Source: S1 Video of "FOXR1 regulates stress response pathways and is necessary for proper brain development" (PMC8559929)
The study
The authors examine a rare missense variant of FOXR1, M280L (methionine 280 changed to leucine), found in one person with a severe neurological disorder. FOXR1 is a forkhead-box transcription factor whose function was largely unknown. They express normal or M280L FOXR1 in cultured cells, compare the two proteins with and without cellular stress, and also study mice lacking the gene.

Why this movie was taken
It belongs to the stress experiments. Live HEK293T cells (a human embryonic kidney line) transiently transfected with M280L FOXR1 carrying an N-terminal EGFP tag are followed by time-lapse while deprived of CO2, used here as an oxidative stress. In the paper's protocol, 5% CO2 is withheld for 24 h at 37 °C. Green is the tagged mutant protein; untransfected cells are not labelled. Single panel, one channel, with no clock or scale bar visible in the first and last frames. The frame interval, total filmed time and scale are not stated. No normal-FOXR1 or unstressed control is shown in this movie.

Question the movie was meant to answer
How do the amount and distribution of the mutant protein within cells behave over time under CO2 deprivation?

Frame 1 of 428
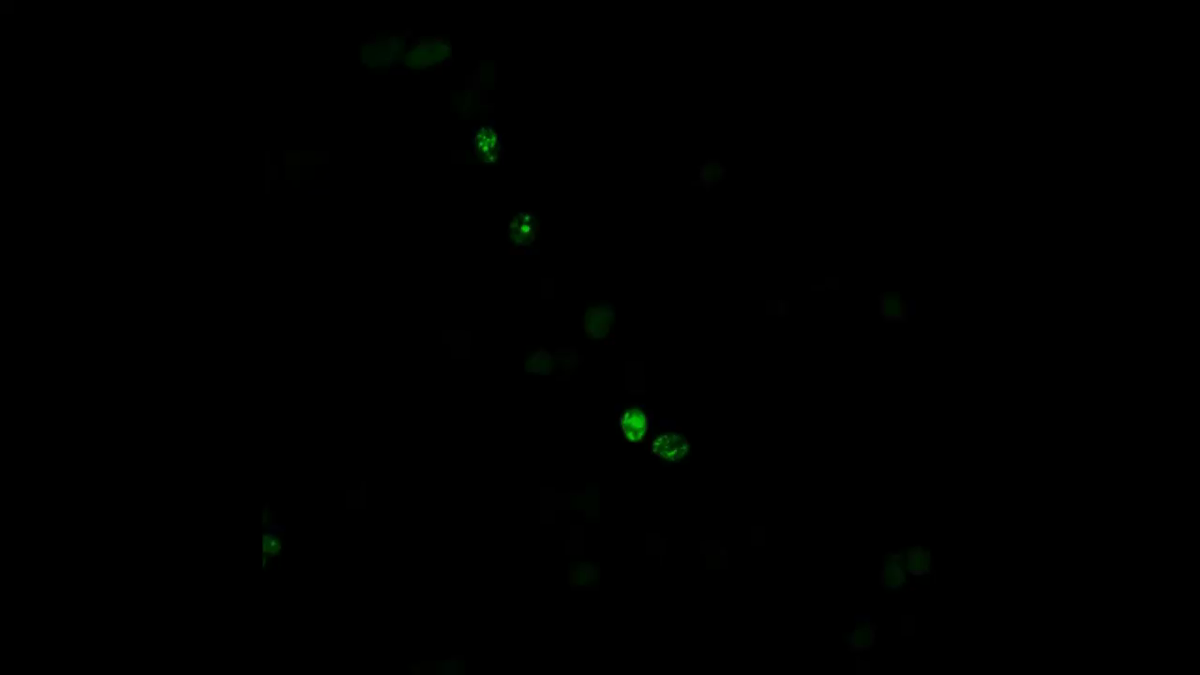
FOXR1 is a forkhead transcription factor: proteins of this family are made in the cytoplasm, imported into the nucleus and bind DNA through a winged-helix domain to set gene activity. Here HEK293T cells make the M280L mutant from a transfected plasmid, so EGFP reports where that protein sits and roughly how much each cell holds. Withholding CO2 upsets the bicarbonate buffer and should make the medium alkaline; the authors use it as an oxidative stress, to ask whether the mutant protein stays dispersed, clusters or is lost.

At the start, expression already varies widely, as expected when cells take up different plasmid doses. Most visible cells are dim, with M280L spread evenly through a smooth oval that is probably the nucleus, though no DNA stain confirms it. The few bright cells hold it unevenly: one has many round foci, one a dominant focus with smaller ones, and an adjacent pair has short strands and patches, with a large dense mass in the brighter cell. Clustering alongside high expression suggests a concentration-dependent process, such as aggregation or condensation, but binding to nuclear structures could also contribute, and foci in dim cells might escape detection. Because these clusters exist in the first frame, stress cannot be assumed to have caused them.

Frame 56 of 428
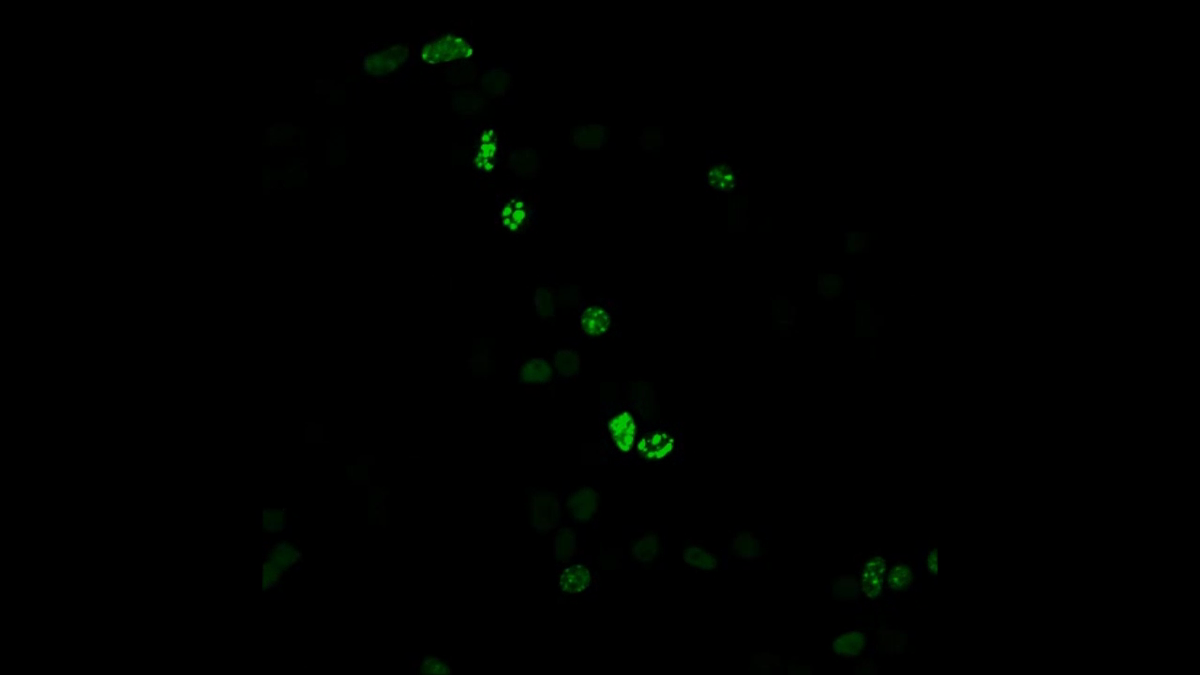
The cells are accumulating M280L faster than they lose it, and as levels rise, more of them cluster it. Nearly every visible cell brightens and previously undetectable ones appear, probably because the plasmid is still being expressed; the alkaline shift alone should raise EGFP brightness only slightly near neutral pH.

The central dim cell shows the order: M280L brightens while still smooth, turns grainy around frame 38, then gathers into discrete foci by frame 56. Several other initially smooth cells also become punctate, while dimmer ones stay diffuse. This strengthens the idea of a concentration threshold, though stress duration rises alongside protein level and could lower that threshold.

In cells that already had clusters, the foci grow. The cell with one dominant focus gains several large round ones, and the lower cell of the adjacent pair replaces fine strands with thick patches. Recruitment or merging could do this; roundness hints at liquid-like condensates but does not prove it. Without an unstressed control, CO2 loss cannot be named the cause.

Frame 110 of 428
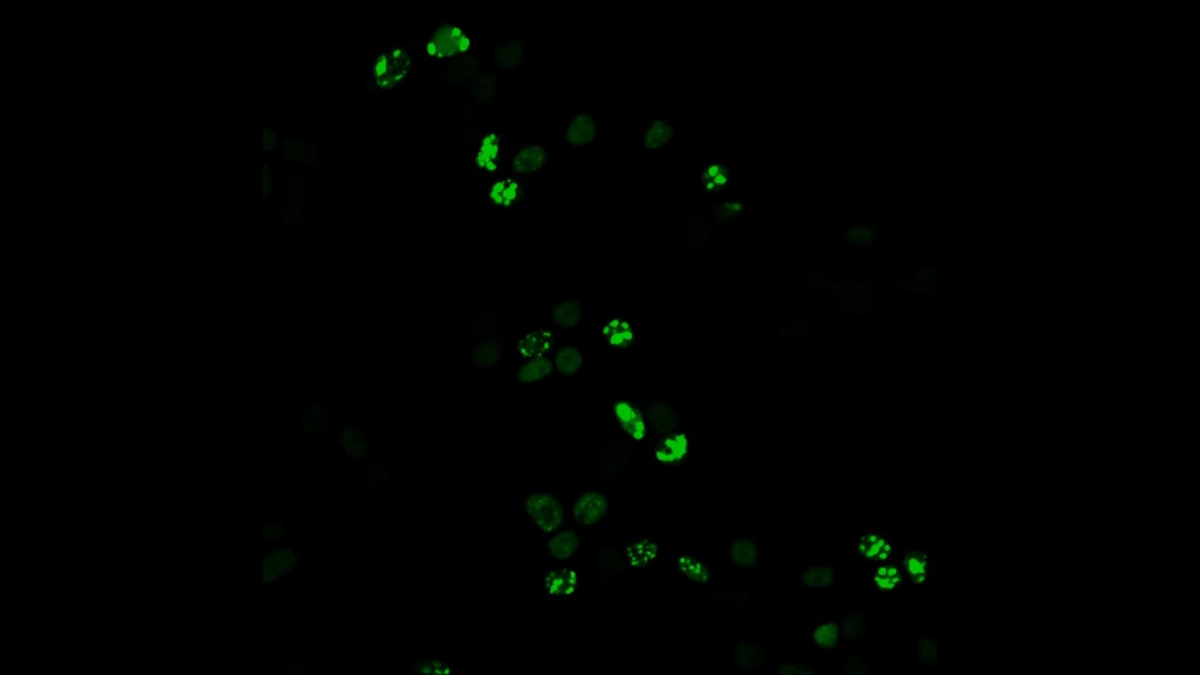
M280L is now collecting mainly in clusters, and the clusters are coarsening into fewer, larger bodies. The central cell shows both: its foci swell into several big lobes and take most of the added protein, while the smooth signal between them stays roughly level from frame 56 to 110. A dispersed pool that stops rising while the total climbs is expected once a single protein condenses above its saturation level (PMC8289413); glare from the lobes could hide a real fall. In the upper pair, many small foci along the edge of one cell give way to about three large ones. Fusion or growth of large bodies at the expense of small ones could explain this; neither can be resolved here.

More cells convert, including several smooth ones near the bottom, while others keep brightening and turn only grainy. One conversion weakens the single-threshold idea from earlier notes: a dim cell left of the central one forms foci from about frame 86, while its neighbour below, about one and a half times as bright, stays smooth. Cells therefore probably differ in their threshold, through chance nucleation, stress state or chaperone capacity.

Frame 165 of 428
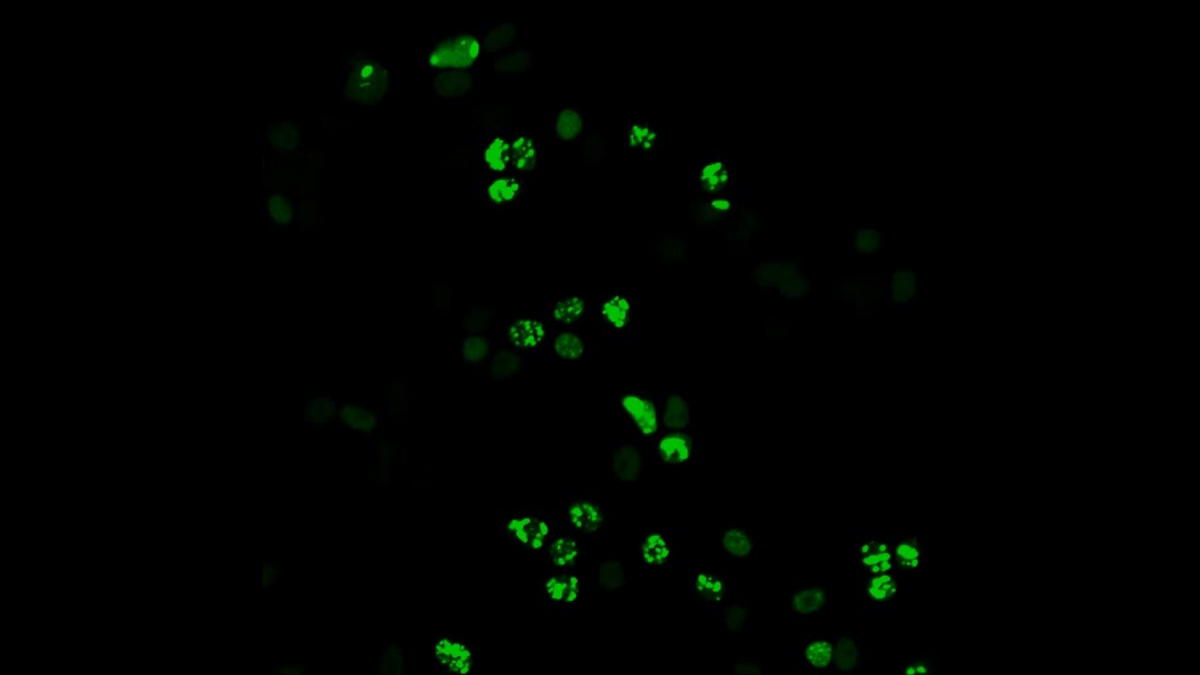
Clustering of M280L is spreading to most moderately bright cells, but is not the only outcome. The lower-left trio, mostly grainy at frame 110, develops foci by about frame 128, then thick lobes in one cell. Just above the central group, a dimmer cell shows one focus by frame 131 and several by 165, consistent with nucleation followed by growth. A brighter smooth cell near the top still has none, so level alone does not set the timing.

Three cells depart from the coarsening pattern. In the upper-left cell, dispersed M280L escapes its compartment between about frames 107 and 117: it spreads from the oval into a spindle-shaped area, probably the whole cell, and its density roughly halves, while many foci shrink to one main body. This supports the oval being the nucleus, and its envelope has probably ruptured or broken down for mitosis, though no division follows here; nuclear polyglutamine aggregates can rupture it in other cells (PMC11329780). Its neighbour keeps large edge bodies as its diffuse signal rises, so clusters do not always deplete the soluble pool. The smooth cell below the central punctate one fades without clustering, probably through protein loss, spreading or leaving focus.

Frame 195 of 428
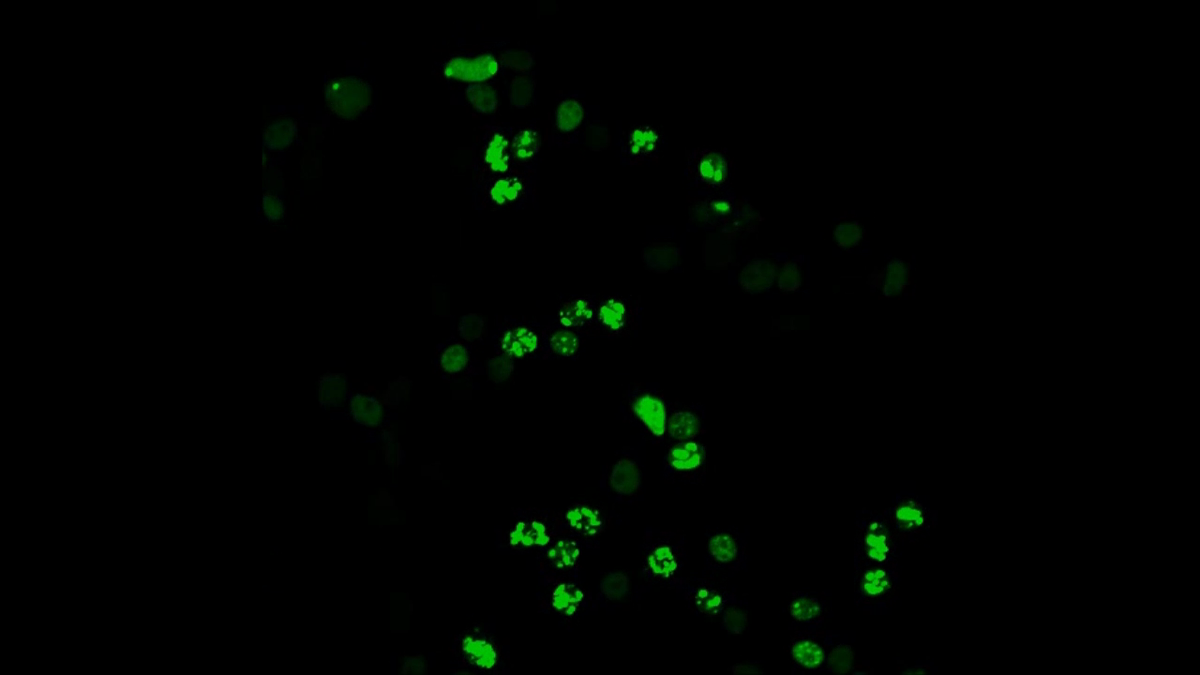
M280L clustering keeps recruiting new cells, while in one it clearly runs in reverse. The dim cell beside the bright pair stays nearly smooth until about frame 185, then shows several foci by 195. A smooth cell to its lower right turns grainy around 180, and in the central group the smooth neighbour of the faded cell develops foci. The brighter smooth cell near the top still has no clear foci, which again argues against one shared threshold.

Existing clusters remain deformable: the lower pair cell's dense mass opens into two upper lobes and a crescent by 180–185, then regroups. Flow, fusion and fission could do this, although nuclear rotation could mimic part of it. In the upper pair cell, the dense body at one end loses its outline as the whole nucleus fills, but saturation could hide the border.

In the upper-left cell, the main body shrinks to a small spot while diffuse signal around it rises, recovering up to about 60% of what the body loses. Transfer on this scale favours dissolution over loss of focus, probably by chaperones or because contents now mix with the cytoplasm after the earlier spill. Cell death is not shown.

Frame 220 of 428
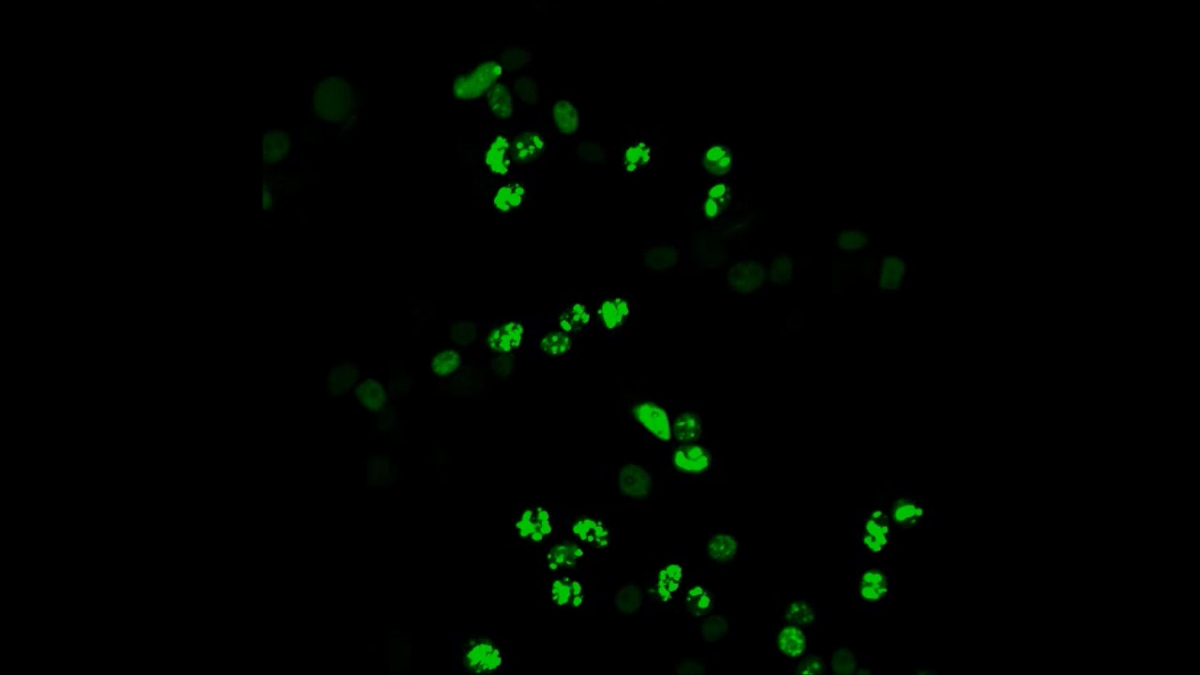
Clustering and loss of clusters continue side by side, so M280L exchanges between clustered and dispersed states in a cell-specific way. The punctate cell in the lower part of the central group and the dim cell beside the bright pair both gain clearer, brighter foci, so recent nucleation is moving into growth. A smooth cell beneath the elongated bright one at the top turns grainy.

The upper-left cell's last spot disappears by about frame 207 while its wide, dim signal holds steady, completing the dissolution. The elongated cell also loses one of its two end bodies while its diffuse signal stays high.

The upper cell of the bright pair remains full of M280L around a small round gap, and a dim cell below has a similar one. These are probably nucleoli excluding the protein, which strengthens the nuclear assignment. The lower pair cell's crescent closes toward a ring, compacts and reopens; deformation or rotation could explain this. In the upper-right pair's lower cell, haze beside the one compact body sharpens into a second large body between 216 and 219. So fast a change fits a body turning into focus, not new assembly.

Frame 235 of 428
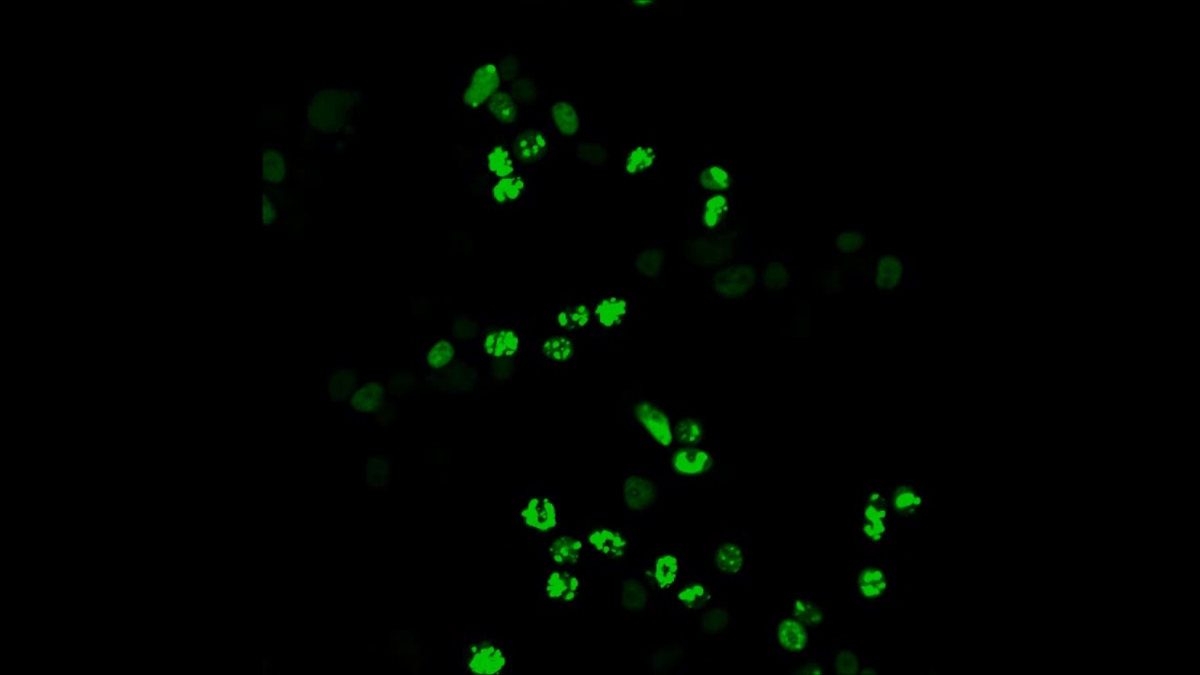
M280L clusters keep forming in new cells, while older ones rearrange around spaces that hold less of the protein. The grainy cell right of the lower group crosses into clear clustering, with discrete foci by about frame 230 and its diffuse signal still present, as expected early in growth. The smooth cell near the top remains unclustered despite comparable or higher signal.

In the lower group, the uppermost cell's lobes join into a thick, incomplete ring around a darker centre holding tiny foci, and another cell's clusters form a similar ring. A nucleolus or dense chromatin could confine them there; rotation could also expose an existing gap. In the bright pair's lower cell, the upper lobe becomes continuous with the crescent, leaving a notch. Two bodies in the lower cell of the upper-right pair press together but keep a waist between them, so contact or overlap is likelier than fusion. In the bright pair's upper cell, which had been filled with M280L, one end begins to dim.

The elongated top cell shows a small spot at its opposite end again, so the loss noted earlier was probably a focus change.

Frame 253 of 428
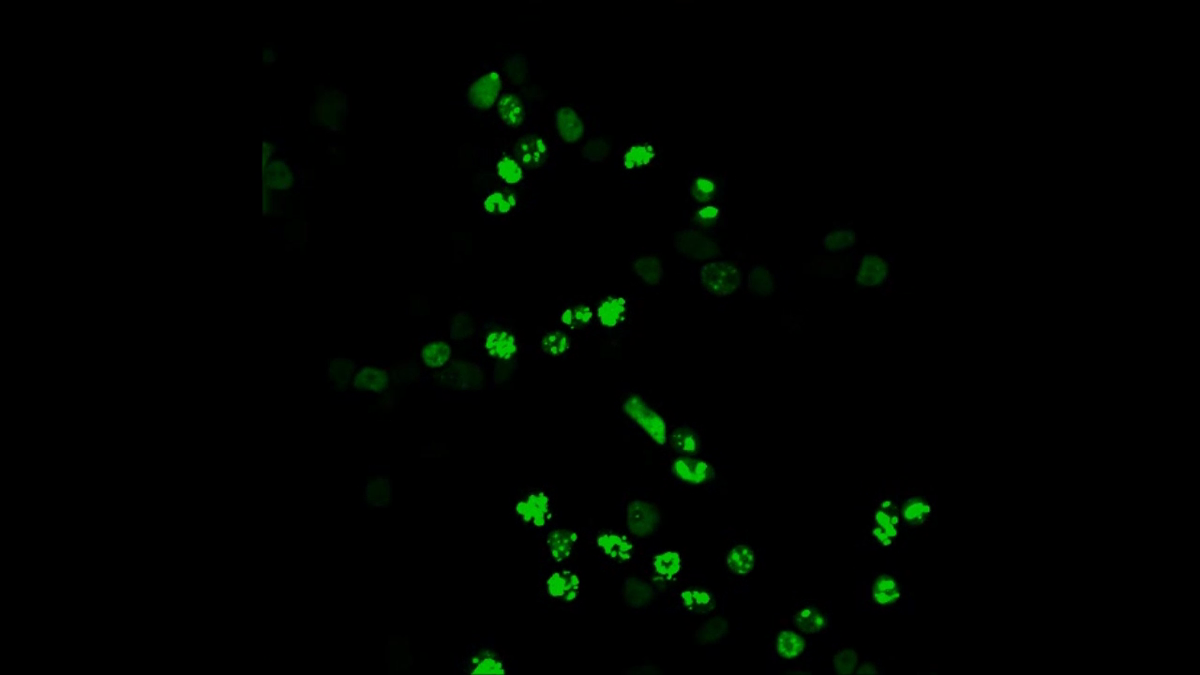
M280L is now nucleating in a nucleus that holds little of it, while clusters that started recently move into growth. The large dim cell below the upper-right pair is smooth to faintly grainy at first, then shows scattered small foci by about frames 250–253, while the smooth cell near the top, about twice as bright, still has none. This again argues that each cell's folding capacity, stress state or chance sets the timing, and not protein level alone. The cell right of the lower group gains larger, sharper foci while the signal between them does not fall, so continued synthesis probably feeds both pools; the grainy cell beneath the bright top cell also becomes clearly punctate. In the lower group's large smooth cell, one tiny focus becomes clear inside the round gap, so a nucleolus may be seeding it.

The ring in the lower group's uppermost cell opens and becomes a lobed mass, so it was not a stable shell; rotation or cluster movement could explain this. In the upper-right pair's lower cell, the two touching bodies part by about 238. One then blurs to haze by 249 while the other stays sharp, which fits tilting or leaving focus, not compaction.

The upper-left cell keeps fading without reforming clusters, probably through degradation, leakage or drift out of focus.

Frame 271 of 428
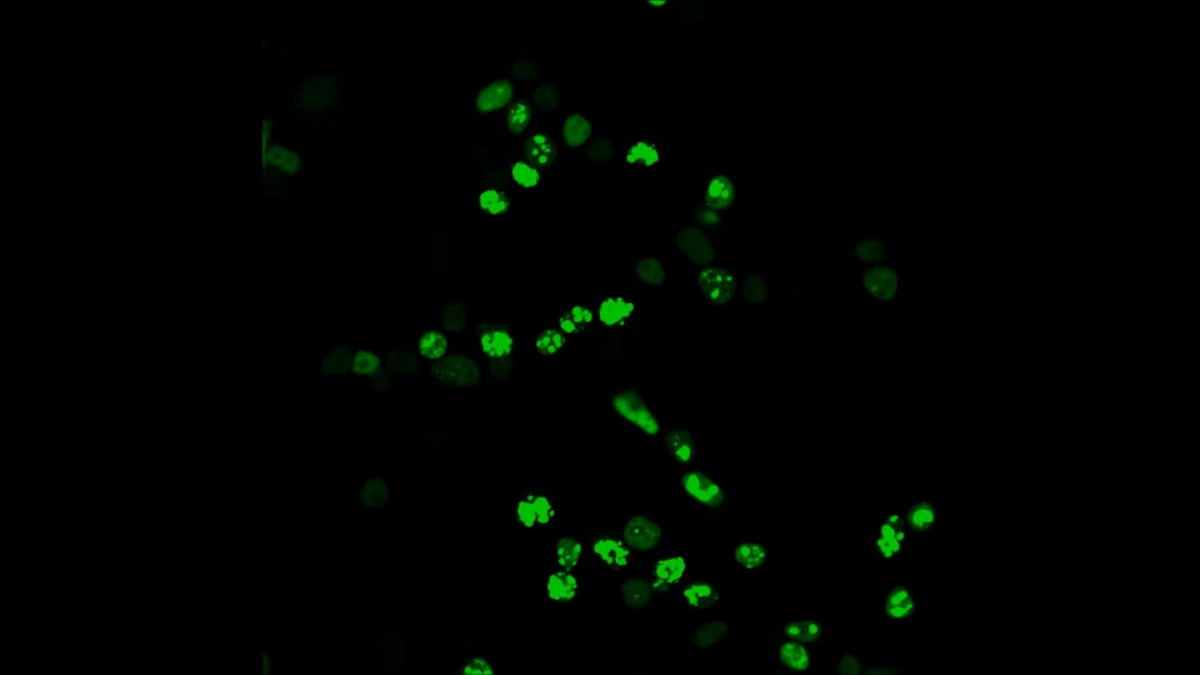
M280L clustering is entering growth in the large dim cell below the upper-right pair: its many tiny foci give way to fewer, larger, brighter ones. The signal between them does not fall, so new synthesis or exchange and merging between foci must supply the growth as well as the soluble pool. An even dimmer cell in the left group now shows fine specks, and its brighter neighbour turns more punctate, while the smooth cell near the top still has no clear foci. Protein level alone therefore still does not set the timing.

In the upper-right pair, the lower cell's compact body shrinks over several frames, then becomes an edgeless haze between 268 and 271. So abrupt a blur fits loss of focus better than dissolution. Its neighbour appears larger, with several lobes and more diffuse signal. The bright pair's upper cell, once filled with M280L, keeps dimming and now shows no dense body, so it is probably losing protein as well as clusters.

Two smooth cells in the lower group each hold a single tiny focus, one clearly inside a darker round space. This may mark a nucleolus, so some M280L could nucleate there; other nuclear proteins gather in nucleoli during heat shock and are later released with HSP70 (PMC6570483).

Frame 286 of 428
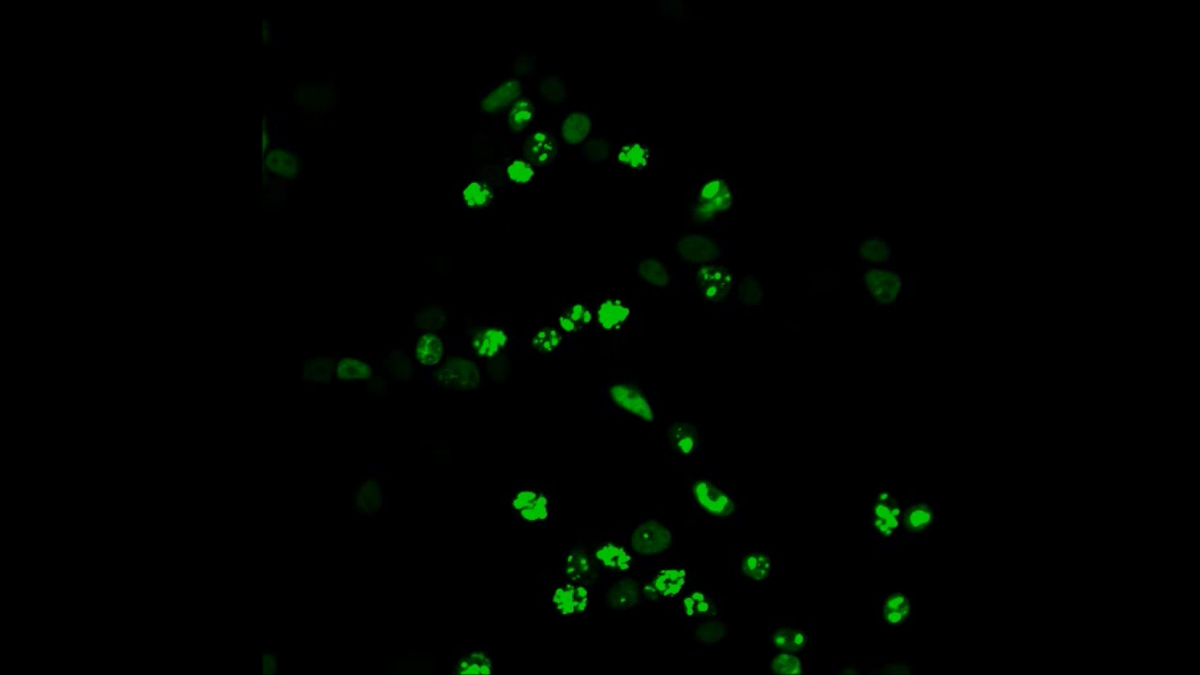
M280L is still consolidating in recently converted nuclei, but one clustered nucleus now appears to spill its contents. In the punctate cell at the left of the lower group, diffuse signal drops by over 40% between about frames 279 and 283 as haze spreads beyond the old outline into a larger round area, leaving the foci inside. This resembles the upper-left cell's earlier spill and suggests a ruptured or dismantled nuclear envelope, although a second dim cell sliding underneath could add the haze.

In the punctate cell beneath the bright top cell, several foci give way to one large bent body by about frame 279, with the rest forming a faint rim, as expected from fusion or recruitment. The large dim cell below the upper-right pair keeps sharp foci, one now clearly larger. The smooth cell near the top still resists clustering. In the bright pair's lower cell, the lobes settle into a continuous crescent around a low-signal space, probably a nucleolus.

Elsewhere in the lower group, one compact mass opens into many lobes, mainly from 283, and a curved mass becomes separate rounded bodies. Fission is possible, but rotation or a new focal plane is as likely. The upper-right pair's lower cell shows only an edgeless glow, as expected for a body just out of focus.

